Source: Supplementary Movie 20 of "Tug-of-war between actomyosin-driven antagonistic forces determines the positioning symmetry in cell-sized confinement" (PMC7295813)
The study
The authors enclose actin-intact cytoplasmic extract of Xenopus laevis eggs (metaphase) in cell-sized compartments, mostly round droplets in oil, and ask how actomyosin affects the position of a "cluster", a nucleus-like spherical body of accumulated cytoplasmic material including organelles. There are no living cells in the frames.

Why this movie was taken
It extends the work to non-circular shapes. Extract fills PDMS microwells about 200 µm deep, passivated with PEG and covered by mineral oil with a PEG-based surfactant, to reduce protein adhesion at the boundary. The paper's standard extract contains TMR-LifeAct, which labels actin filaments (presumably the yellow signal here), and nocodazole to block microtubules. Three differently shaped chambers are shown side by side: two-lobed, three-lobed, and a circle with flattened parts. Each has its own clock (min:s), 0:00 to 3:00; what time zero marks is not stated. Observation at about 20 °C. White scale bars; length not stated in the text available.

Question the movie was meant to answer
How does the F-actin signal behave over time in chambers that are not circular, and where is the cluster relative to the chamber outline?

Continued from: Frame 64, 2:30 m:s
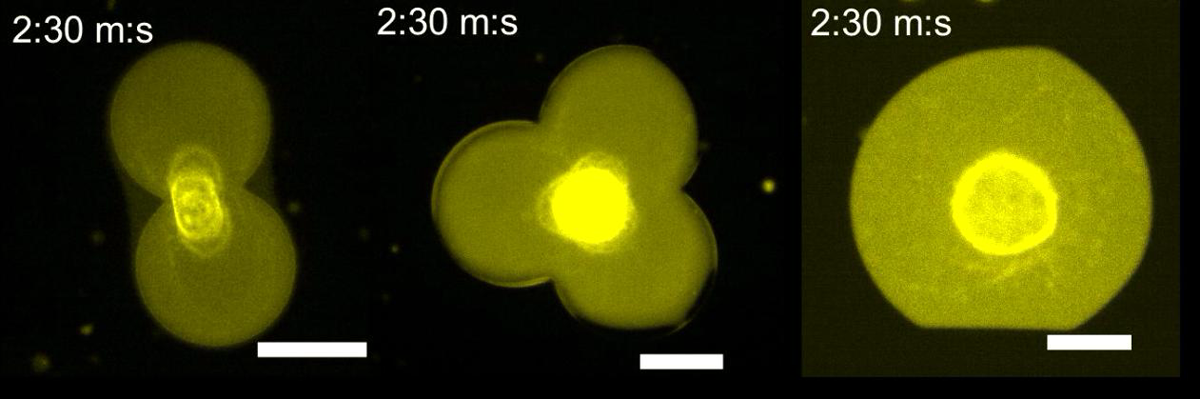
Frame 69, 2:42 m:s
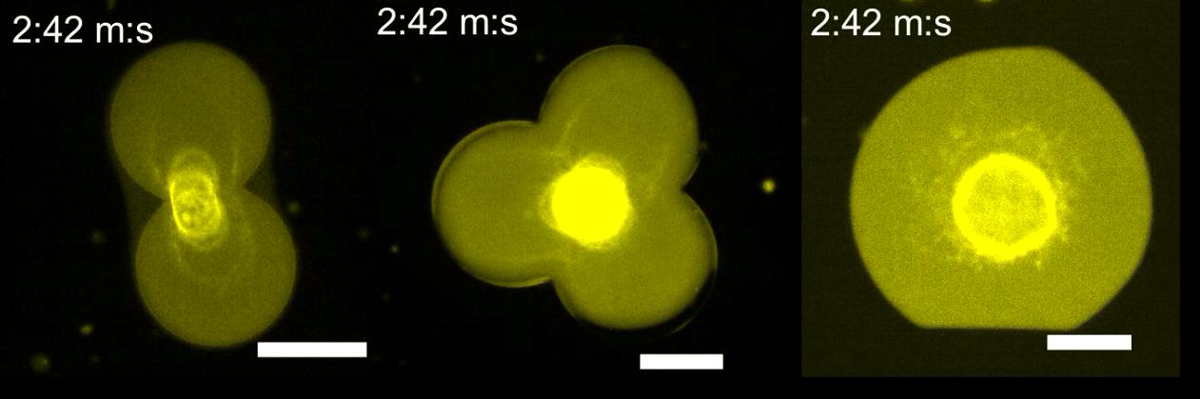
The actin networks in both lobed chambers begin a fourth contraction, while the flattened circle delivers its third. In the three-lobed chamber, the faint LifeAct streak in the upper lobe strengthens by 2:36 and lengthens into an arc by 2:42, with a fainter strand in the left lobe approaching it near their shared notch. The streak reached a similar strength at about 0:39 and 1:39, so successive cycles last roughly 60 s and the rhythm is steady. In the two-lobed chamber, strands line both lobes near the neck while old actin still caps the cluster, which confirms that rebuilding overlaps with packing.

In the flattened circle, the near-wall streaks reach the rim by 2:36 and merge by 2:42, thickening that side. The far network sharpens into a ragged arc, closing roughly 40% of its gap in 6 s. This matches 1:24, 78 s earlier, so the near-first order also repeats. Myosin II probably pulls on networks all round, and this cluster does not shift.

The clusters in the lobed chambers are at the turning points of their swings: the one in the neck is already leaving the lower lobe, and the one in the three-lobed chamber has crept toward the upper lobe by about 2% of its diameter since 2:30.

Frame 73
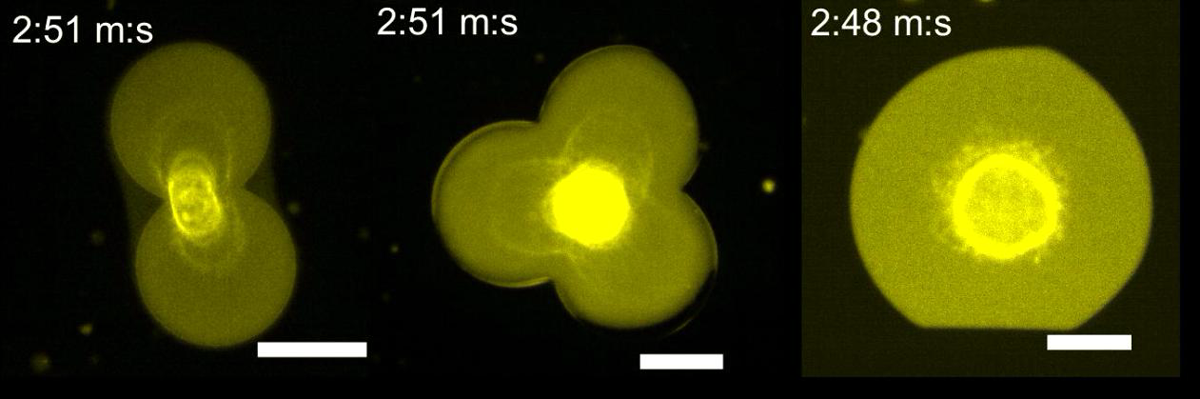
The lobed chambers are now well into their fourth contraction, while the flattened circle completes its third delivery of actin. In the three-lobed chamber, LifeAct strands first sharpen along the flanks of the upper and left lobes. By 2:51 a faint tip closes each pair into an arch, with the cusp again beside their shared notch. The left lobe reached this stage at 1:51, so the roughly one-minute rhythm and the flanks-first order both repeat. The flanks may show first because the network there starts nearer the notches and is concentrated sooner.

In the two-lobed chamber, a faint arch now spans the upper lobe outside the old cap, and the lower arc draws toward the neck.

In the flattened circle, by 2:48 the far patches lose about half of their gap and form a ragged fringe, as they did at 1:30, 78 s earlier. Some patches seem to keep their identity while moving inward, again favouring contraction of an existing network. That cluster stays put. The other two swing once more as their arches close, away from the upper lobe in the three-lobed chamber and away from the lower lobe in the two-lobed one, but only by about 2% of their length so far.

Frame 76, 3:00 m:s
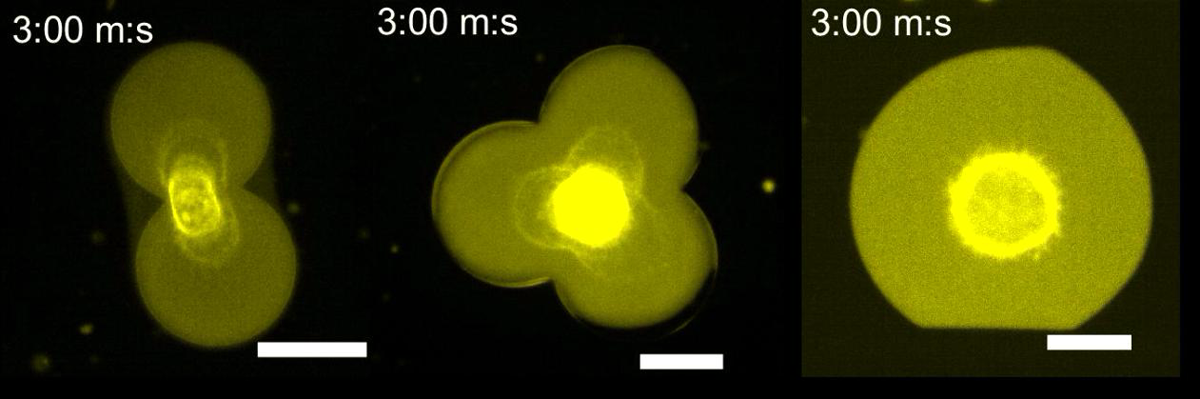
The extract ends the movie mid-cycle, with the fourth contraction closing in both lobed chambers and the third delivery of actin complete in the flattened circle. There, the ragged far-side fringe packs into the rim by 2:54, as it did by 1:36, and then barely changes. The rim is left thickest on that far side, as after the first delivery.

In the three-lobed chamber, the left and upper lobes' LifeAct arcs each lose roughly a third of their gap to the cluster in 9 s and brighten. A fainter arc is beginning to show in the third lobe, which again lags. In the two-lobed chamber, the arcs sharpen and draw toward the neck from both sides.

Over three minutes, each chamber repeats its own pattern of contraction while its cluster stays near the junction or middle. In the lobed chambers the cluster is not still: it creeps toward one lobe while the network rebuilds and is carried back as the arcs close, by 3 to 11% of its length each time. This would fit a rebuilding network pulling outward and a closing wave restoring the cluster. The swings recur within a narrow range, which suggests active positioning, but without a large displacement or myosin inhibition this movie cannot prove it.

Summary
In this extract, actin assembles into a network that myosin II probably contracts, packing material around a central cluster while the network rebuilds outside. Myosin is unlabelled, and nocodazole blocks microtubules. Each chamber repeats the process throughout the three minutes. At 0:00 all three already hold a compact, LifeAct-rich cluster surrounded by a closing band. In the flattened circle, the network reaches the cluster at about 0:12, 1:30 and 2:48, a cycle near 78 s (frames 6 s apart); it appears first near the long flat wall, and the far side arrives last. In the three-lobed chamber, faint streaks reappear near 0:30, 1:30 and 2:30 and arcs pass the same points every 60 to 66 s; each bulged network rounds toward a halo as it closes. In the two-lobed chamber, arcs retreat from both lobes toward the neck about every 60 s, with new strands appearing while old actin still caps the cluster. In both lobed chambers the cluster swings slightly back and forth with each cycle. At 3:00 these chambers are again mid-contraction.

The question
The movie answers this clearly as description and only partly as mechanism. F-actin forms recurrent, inward-moving waves in all three shapes. Away from the cluster, the networks reflect the outline: paired arcs in two lobes (2:12, 3:00) and bulges with a cusp beside a notch in three (0:48, 3:00). Near the cluster this imprint fades (1:30). The clusters stay in the neck, near the three-lobe junction, and near the middle of the flattened circle, slightly closer to its long flat wall. The last holds still to within 1% of its diameter. The other two swing by 3 to 11% of their length, away from the lobe where the network appears first as its arcs close, then slowly back. Because the clusters begin near these places, the movie shows position kept against small excursions, not centring from afar. In other egg-extract droplets, a cluster pulled aside by a magnet returns to the middle, also with nocodazole [PMC7173961].

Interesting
First, the cluster swings in step with the wave in both lobed chambers: it creeps toward one lobe while the network rebuilds, then reverses near 0:36, 1:36 and 2:35 to 2:45. The authors' model sets waves that carry the cluster inward against actin bridges that pull it to the wall [PMC13639344], and their Supplementary Movie 12 shows larger swings in a round droplet. I am confident of the motion, less so of the force, since no bridge is visible; cut the network in one lobe with a laser and follow the cluster.

Second, the period is about 60 to 65 s in the lobed chambers and 78 s in the flattened circle. Path length or extract activity could set it; in round droplets the period rises weakly with diameter [PMC13639344]. With one chamber per shape the cause is open; vary size and shape using one extract batch. Arrival order also repeats: the third lobe lags in the second and third contractions, and the near-wall side leads in the flattened circle.

Third, the flattened circle's cluster keeps a LifeAct-rich rim around a poorer interior. Each wave enlarges this body, and its area then falls by 15 to 20% before the next wave, so the newly delivered actin is compacted, disassembled, or both. The pattern is clear and the explanation uncertain; photobleach the rim, image in three dimensions, and slow disassembly with a filament stabiliser.

